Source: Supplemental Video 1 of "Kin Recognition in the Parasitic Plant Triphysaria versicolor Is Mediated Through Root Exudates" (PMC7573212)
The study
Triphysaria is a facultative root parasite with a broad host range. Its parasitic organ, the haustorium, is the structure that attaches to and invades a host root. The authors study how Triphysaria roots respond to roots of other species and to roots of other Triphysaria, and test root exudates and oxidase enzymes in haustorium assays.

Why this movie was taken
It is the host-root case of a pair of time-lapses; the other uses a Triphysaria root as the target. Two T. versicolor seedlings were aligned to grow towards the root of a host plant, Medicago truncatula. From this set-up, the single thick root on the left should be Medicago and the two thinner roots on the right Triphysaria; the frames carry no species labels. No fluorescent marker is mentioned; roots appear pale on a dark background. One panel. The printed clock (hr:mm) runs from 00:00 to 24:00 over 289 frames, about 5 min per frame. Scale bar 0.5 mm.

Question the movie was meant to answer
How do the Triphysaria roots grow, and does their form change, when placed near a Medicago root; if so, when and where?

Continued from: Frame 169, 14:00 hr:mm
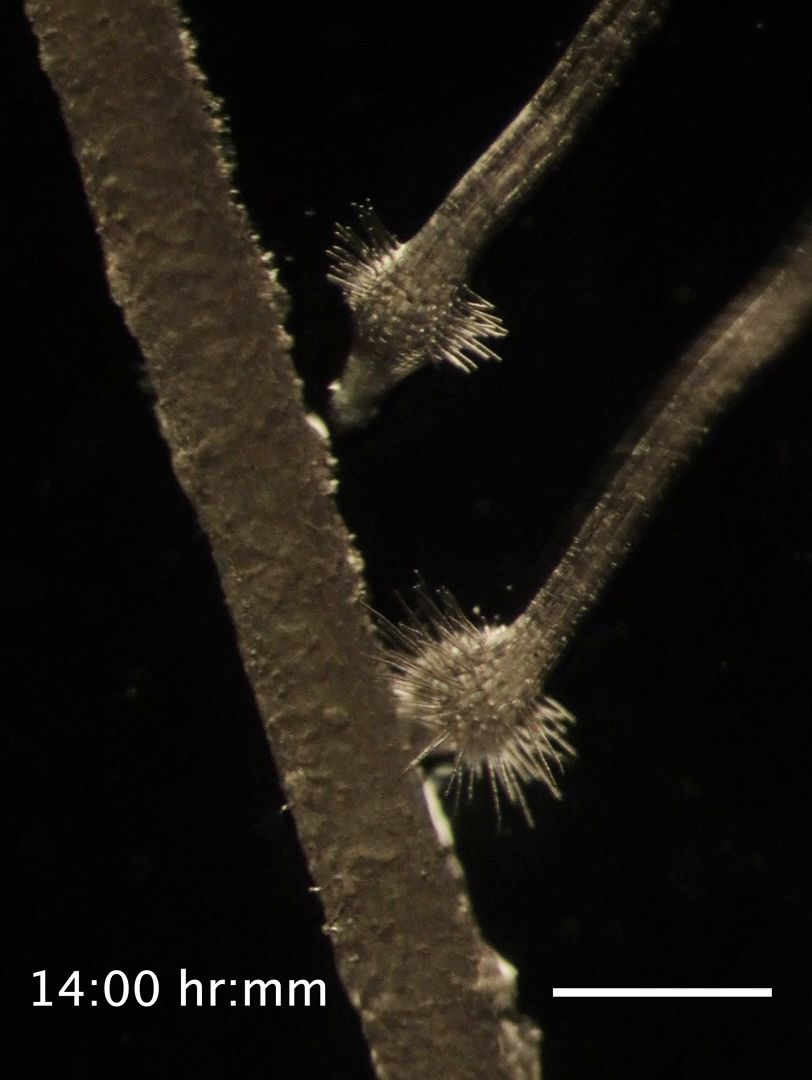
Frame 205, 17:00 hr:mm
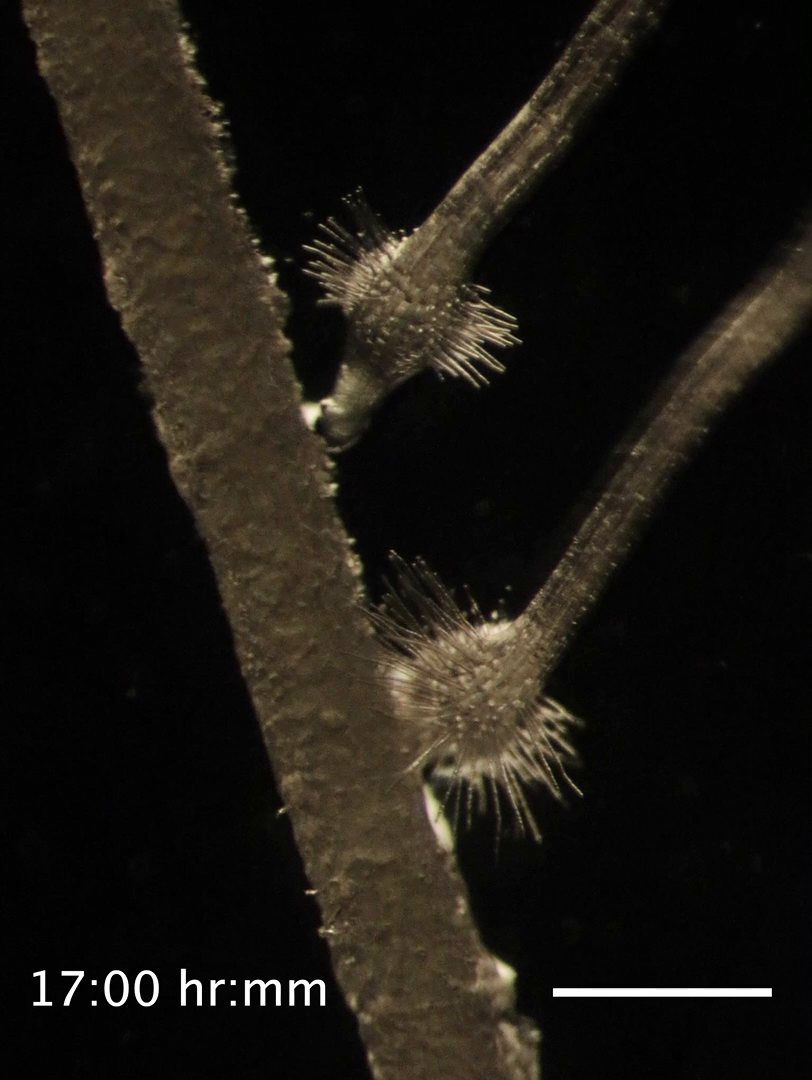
The upper Triphysaria root closes its last gap to Medicago, about seven hours after its hairs first appeared, so contact comes late in this response rather than starting it. Its bare end creeps about 0.035 mm, partly toward the host and partly along it, and becomes blunter. The gap narrows through 15:30, and by 16:00 to 16:30 the end appears joined to the host's nearest bump. The bright bridge could be touching tissue or a film of water or mucilage, so adhesion is not proven. Slight elongation and unequal expansion behind the tip probably bring it there.

Epidermal cells in both haustoria are still extending hairs, by roughly 30 to 50 µm on the upper root and somewhat less on the lower, where growth appears to be slowing. A few more of the lower root's hairs lie across the host's edge. The exposed surface of either swelling stretches by only one or two percent, against nearly a third in the upper root's fastest three hours. Cortical expansion has thus largely levelled off before hair growth. Any invasion beneath the contact remains hidden.

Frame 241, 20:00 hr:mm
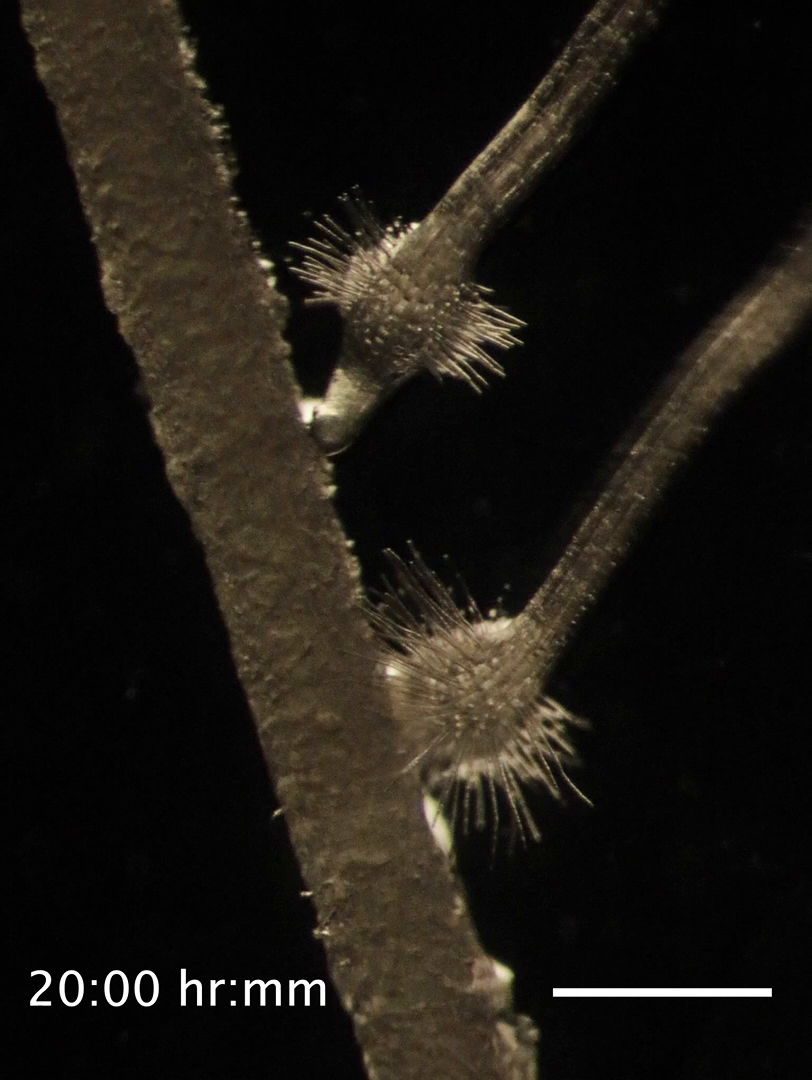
Both Triphysaria roots now have formed haustoria that are maturing slowly, and the clearest change is that both settle more fully against Medicago. The upper root's blunt end creeps only about 10 to 15 µm, but the dark space between it and the host shrinks, so what began as one bridge at a bump becomes a broader apposition. On the lower root, the dark corner left between swelling and host also fills in, and the base of the haustorium lies against a longer stretch of host. Slight residual expansion could press them there, though capillary pull from a liquid film could do the same. The ends do not slide away, which fits a stable attachment without proving adhesion.

Hair growth is winding down unevenly: the longest hairs on both roots gain roughly 20 to 35 µm in three hours, at most about 0.2 µm per minute, while others on the lower root hardly lengthen. Individual epidermal cells are probably ending tip growth at different times. The exposed part of neither swelling measurably widens, so cortical expansion remains on its plateau. Cells at the interface may be differentiating for invasion, but this surface view cannot show that.

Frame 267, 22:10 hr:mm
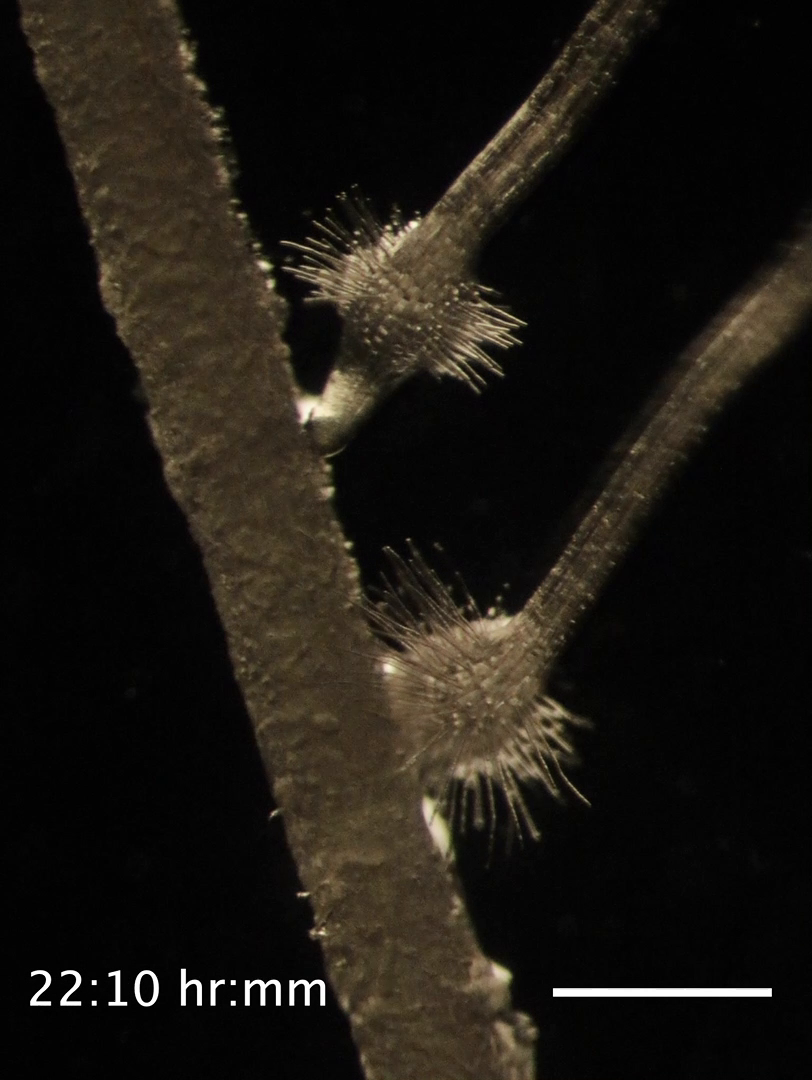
Both Triphysaria haustoria have nearly finished their visible growth, and the two roots, out of step at the start, are now at much the same stage. On the upper root, a few hairs on the host-facing flank still extend by about 15 to 20 µm in just over two hours, while those on the opposite flank hardly change. The lower root's hairs gain almost nothing. Epidermal tip growth is therefore ending cell by cell, latest in the root that started later, as expected if each hair grows for a limited time.

Neither swelling widens, and neither root resumes elongation. The upper root's end stays in place against Medicago, its outline blending more into the bright bridge. That could be closer apposition or simply a reshaped liquid film. Medicago's surface looks unchanged. In the related Phtheirospermum, cells on the host-facing side were dividing at 12 hours after infection, but intrusive cells were described at the interface only at 64 hours (PMC6078332). Division is therefore likelier here than intrusion so far, though Triphysaria may keep a different schedule, and either would be internal and unseen.

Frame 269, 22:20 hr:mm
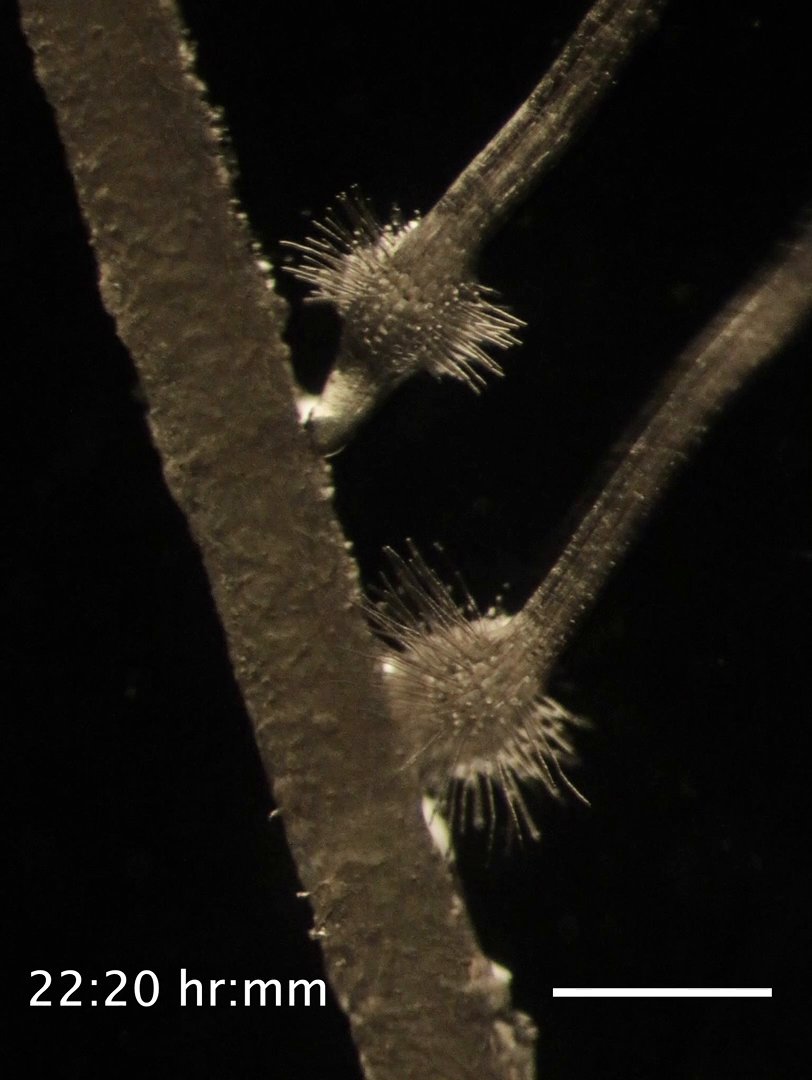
Neither Triphysaria haustorium visibly changes in these 10 minutes: the hairs keep their lengths, the swellings their widths, and both root ends their places against Medicago. This tells us little about whether growth has ended. At the last measured pace, a hair still growing on the upper root would gain only 1 to 2 µm, too little to resolve here. The frames do argue against a sudden renewal of root elongation, which at the upper root's first-hour pace would have moved a tip by roughly 7 µm.

The stillness also shows that neither parasite slips or pulls away from the host. That fits stable attachment, although a liquid film could hold the ends in place just as well. Medicago's surface is unchanged too. Any activity at this stage is probably internal, such as cell division or wall remodelling at the interface, and remains unseen.

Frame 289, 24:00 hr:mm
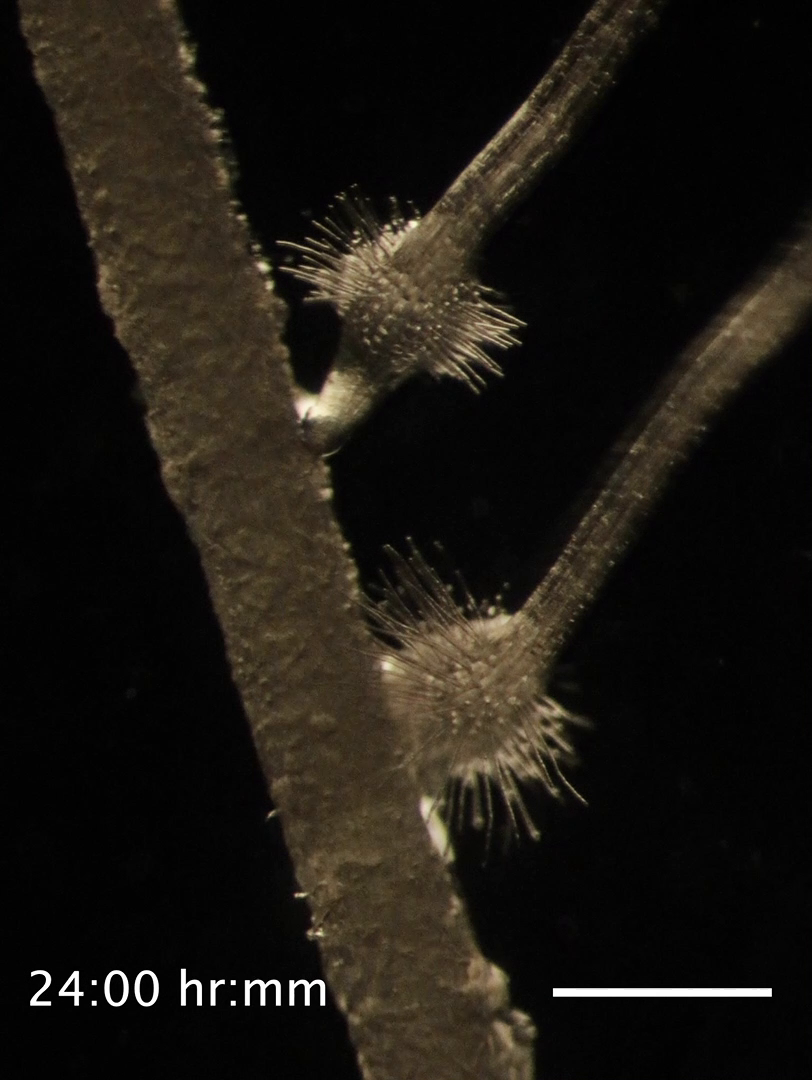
Both Triphysaria haustoria have now reached a visible plateau. Over 100 minutes, the longest host-facing hairs on the upper root gain at most 5 to 8 µm, close to the limit of resolution, while its other hairs and those of the lower root stay the same length. At the previous interval's pace, the upper root's growing hairs would have added roughly 12 to 15 µm, so epidermal tip growth has slowed further or stopped. Neither swelling widens, and both root ends stay in place against Medicago.

By 24 hours, both parasites have stopped foraging and formed haustoria in a short zone behind the tip. Visible swelling began at about 4.5 to 5 hours in the lower root and around 7 to 7.5 hours in the upper, where it and the hairs clearly preceded contact. That order favours a diffusible cue. In the companion movie, two Triphysaria roots set near another Triphysaria root formed no hairy swelling in 24 hours and grew on past it, so the response here probably depends on Medicago, though only two roots were filmed with each target. Penetration and vascular connection remain unseen.

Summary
Triphysaria roots forage by tip growth, then build haustoria near a host by radial cell expansion and hair outgrowth in a short zone. Both roots, starting 0.13 to 0.18 mm from the presumed Medicago root, slowed by about 03:00. The lower one reached the host's edge at 03:00 to 04:00. It began swelling just behind its tip at 04:35 to 05:05, and its epidermal cells put out hairs from about 06:35. The upper root followed across an open gap: a faint shoulder at about 07:00 to 07:30, hairs from 08:30 to 09:00, and apparent contact only at 16:00 to 16:30. Its tip never fully stopped before contact but crept on at about 15 µm per hour. Swelling probably reflects cortical expansion, which largely levelled off by 17:00. Hairs grew longer and nearly stopped by 24:00, while both haustoria settled more closely against the host. In Triphysaria and related parasites, host quinones and phenolics switch on this programme, and in relatives hairs help grip the host. The upper root's order fits such a diffusible cue. Attachment is likely for both, but adhesion, invasion and vascular connection were not visible.

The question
The movie clearly shows how form changes, when and where. Both Triphysaria roots slow, then swell and grow hairs in a short zone just behind the tip, while the tip and older shaft stay without hairs. The 04:05 frame shows slender, smooth roots. By 07:05 the lower root is swollen with short projections, and at 11:00 both bear haustoria, the upper without visible contact. At 20:00 and 24:00 the hairs are long and both ends lie against the host. In the companion movie with a Triphysaria target, neither root forms a hairy swelling in 24 hours and both grow on past the target. The cause is therefore answered in part: the contrast points to Medicago, and change before contact favours a diffusible signal. There is no host-free root, and only two parasites are shown with each target.

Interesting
First, the upper root's tip keeps moving away from its haustorium: the tip-to-swelling distance grows by roughly 0.1 mm after 11:00, nearly all of it by 20:00. Earlier work on this family describes a temporary cessation of elongation (PMC1325228), so this root slows rather than halts. Cells beyond the haustorium may still elongate, so the meristem may survive. I am fairly sure of the measurement and less sure of its cause. Division reporters and longer filming would test it.

Second, hairs form on flanks facing toward and away from the host, yet late growth on the upper root is mainly host-facing. Competence may be set by distance from the tip, while the host prolongs growth. The pattern is clear, but the host effect is a guess from one root. Local exudate sources on either flank could test it.

Third, elongation slows before swelling, by more than an hour in the lower root and several in the upper, which falls from about 40 to 15 µm per hour. The more distant root in the companion movie held about 30 µm per hour for its first seven hours, which fits restraint by the host, but the other slowed while nearing its target. Transfer stress or light could still contribute; confidence is low. Roots with no host, or given purified inducer or an oxidase inhibitor, would separate these.

